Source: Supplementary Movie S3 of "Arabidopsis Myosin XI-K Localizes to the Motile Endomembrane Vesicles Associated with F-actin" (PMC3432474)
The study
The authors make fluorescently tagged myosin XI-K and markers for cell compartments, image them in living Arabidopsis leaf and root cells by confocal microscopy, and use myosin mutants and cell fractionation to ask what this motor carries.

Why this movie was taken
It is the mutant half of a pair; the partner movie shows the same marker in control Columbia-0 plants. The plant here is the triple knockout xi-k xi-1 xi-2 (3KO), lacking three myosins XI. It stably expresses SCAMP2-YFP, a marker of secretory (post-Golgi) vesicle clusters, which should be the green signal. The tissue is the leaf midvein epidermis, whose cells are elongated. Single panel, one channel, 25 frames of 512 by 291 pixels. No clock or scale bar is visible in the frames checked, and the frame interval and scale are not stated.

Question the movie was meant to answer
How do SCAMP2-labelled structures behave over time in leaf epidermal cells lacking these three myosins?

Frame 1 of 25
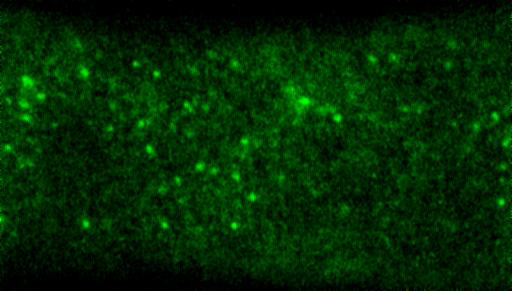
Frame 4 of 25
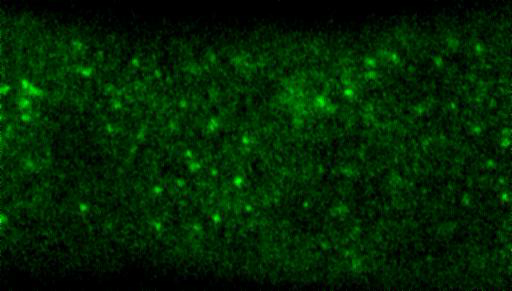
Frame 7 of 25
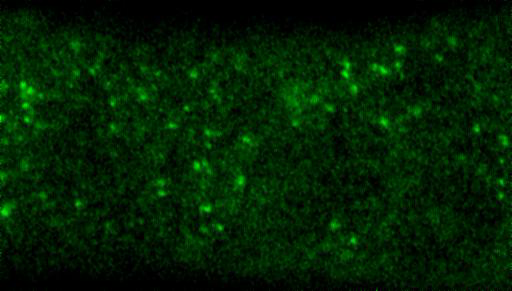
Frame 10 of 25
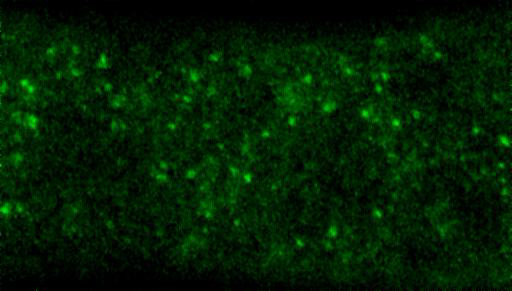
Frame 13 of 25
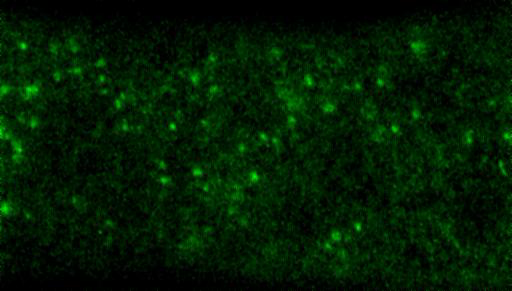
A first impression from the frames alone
One bright SCAMP2 body may stretch and divide into two compartments that later hold beside the patch. Frame 4 shows one bright body at the patch's right margin. In frame 5 it is a short beaded group, in frame 6 an elongated bridge with two ends, and in frame 7 two separate dimmer spots. In frames 8-10 the upper spot steps away while the right one barely moves, and they become the upper and right flanking puncta that hold for many frames. The notes describe branches resolving into puncta but do not link these to the later pair. Trans-Golgi network can release secretory vesicle clusters or fragment, so stretching followed by division is plausible. Two or three overlapping compartments moving apart would look similar, and a third spot in frame 5 complicates the lineage.

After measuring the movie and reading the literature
Apparent dividing vesicle body was probably neighbours passing
What looked like one glowing secretory body splitting in two is best explained by a mobile body passing close to a dim, nearly motionless neighbour that was probably already there three frames before the supposed split.

First, the limits. This is one event in one movie without depth or a second label. The two tests that would settle it, sharper imaging of frame 4 and conservation of light on original data, cannot be run here; summed brightness is too noisy.

In leaf cells lacking three myosins, SCAMP2-YFP marks small bodies assumed to be vesicle clusters. The first reader saw one body stretch and divide between frames 4 and 7. The shapes are real: bright body, three beads, bridge, two spots. The division is not supported.

If the right-hand spot were a daughter, it should be missing earlier. A local peak is within 3 pixels of (330,108) in 4 of 4 frames 1-4 and 19 of 19 frames 1-19. Nearby random sites give this in 0 of 5,321 cases at similar contrast, or 36 at a looser threshold. Frame 2 fits three bodies. In frame 1 the brightest body is 26 pixels away, so its own shape cannot create the right-hand peak.

Three results weaken this. When the site is set blind from frames 7-10, only 2 of 4 early peaks fall inside the 3-pixel window; the other two lie 4 pixels off. In frame 4 two components beat one by 33 BIC units, but simulations show that a strongly elongated single body mimics this in 73% of trials, against 65% for a true pair; round bodies never do. And the early right spot is dim and could be the end of an arm. I therefore lower overlap of separate bodies from 90% to about 82%.

The right spot brightens 1.62-fold while its neighbour dims, but another parked spot brightens 1.66-fold and the neighbour recovers in frame 8. The frame-6 bridge is at the 93rd percentile of 223 pairs, no stronger than in frame 4.

Split look-alikes are common. At one step in this movie they match merges, 88 of 880 against 86 of 891. At three steps they exceed them, 102 against 73 (uncorrected p=0.034), and Columbia shows the same tendency, 159 against 126 (p=0.058). So nothing here is particular to the mutant, though I cannot say that no splits occur.

All four figures, the supplementary table and the passages read report no division. The nearest paper opened, PMC7997971, already shows plant trans-Golgi compartments detaching and fragmenting at super-resolution, so a true division would be of a known kind. What is seen is two nearby bodies moving apart; that they were always separate is the best inference, and any mechanism is untested.

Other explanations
1. One frame-4 body divides into both later spots (about 5%). For: beaded, bridged, separate sequence; a strongly elongated single body can pass for two in 73% of simulations; blind lookback only 2/4. Against: peak at or within 4 px of the site in frames 1-3, and three bodies in frame 2.
2. Contact with transfer of signal to the parked spot (about 6%). For: right spot x1.62 raw, upper body 199 (frame 5) to 140 (frame 7). Against: parked site (293,122) rose x1.66, others x1.35 and x1.31; the frame-6 bridge is at the 93rd percentile of 223 pairs, no more than frame 4 (93rd) or 5 (92nd); upper body back at 187 in frame 8. Focus change would do it too.
3. Other lineage: split within the upper body only, or the right spot as the end of an arm attached to the patch that detaches (about 6% together). For: frame 5 resolves (315,100) and (325,99); frame 1 shows an arm-like row. Against: two upper bodies already resolved in frame 2; only one at frame 6.
4. Noise (about 1%): 19 consecutive frames at one site.

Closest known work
PMC7997971 (Shimizu et al. 2021, opened): nearest. Multicolour super-resolved 4D imaging in Arabidopsis roots shows part of the TGN detaching as Golgi-independent TGN and later splitting and fragmenting. Same: post-Golgi bodies separating. Different: root, other markers, resolved in 3D. Nothing is left as new here, because the present event is not shown to be a division.
PMC3432474 (source, opened): reduced SCAMP2 motility in 3KO, consistent with a parked spot; no division.
Toyooka et al. 2009 was seen only as a citation, not read. PMC4591342 was seen only as a search result; motility, not division.

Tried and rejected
Tests that cannot be run: higher resolution or z-stacks of frame 4, a second marker, conservation of light on original data (summed amplitude too noisy here). Tests that came out weak or against: blind late-site lookback 2/4; single-body simulation shows frame-4 fitting is not decisive if the body was strongly elongated; three-step split excess p=0.034; frame-6 bridge fit unstable (amplitude sd 44-61, middle component worsens BIC 927.3 to 932.5). S7 has 0.4-3.8 detected spots per frame, so its null says nothing. S1, S4, S5 (XI-K marker) and S6 (root hair) not opened.

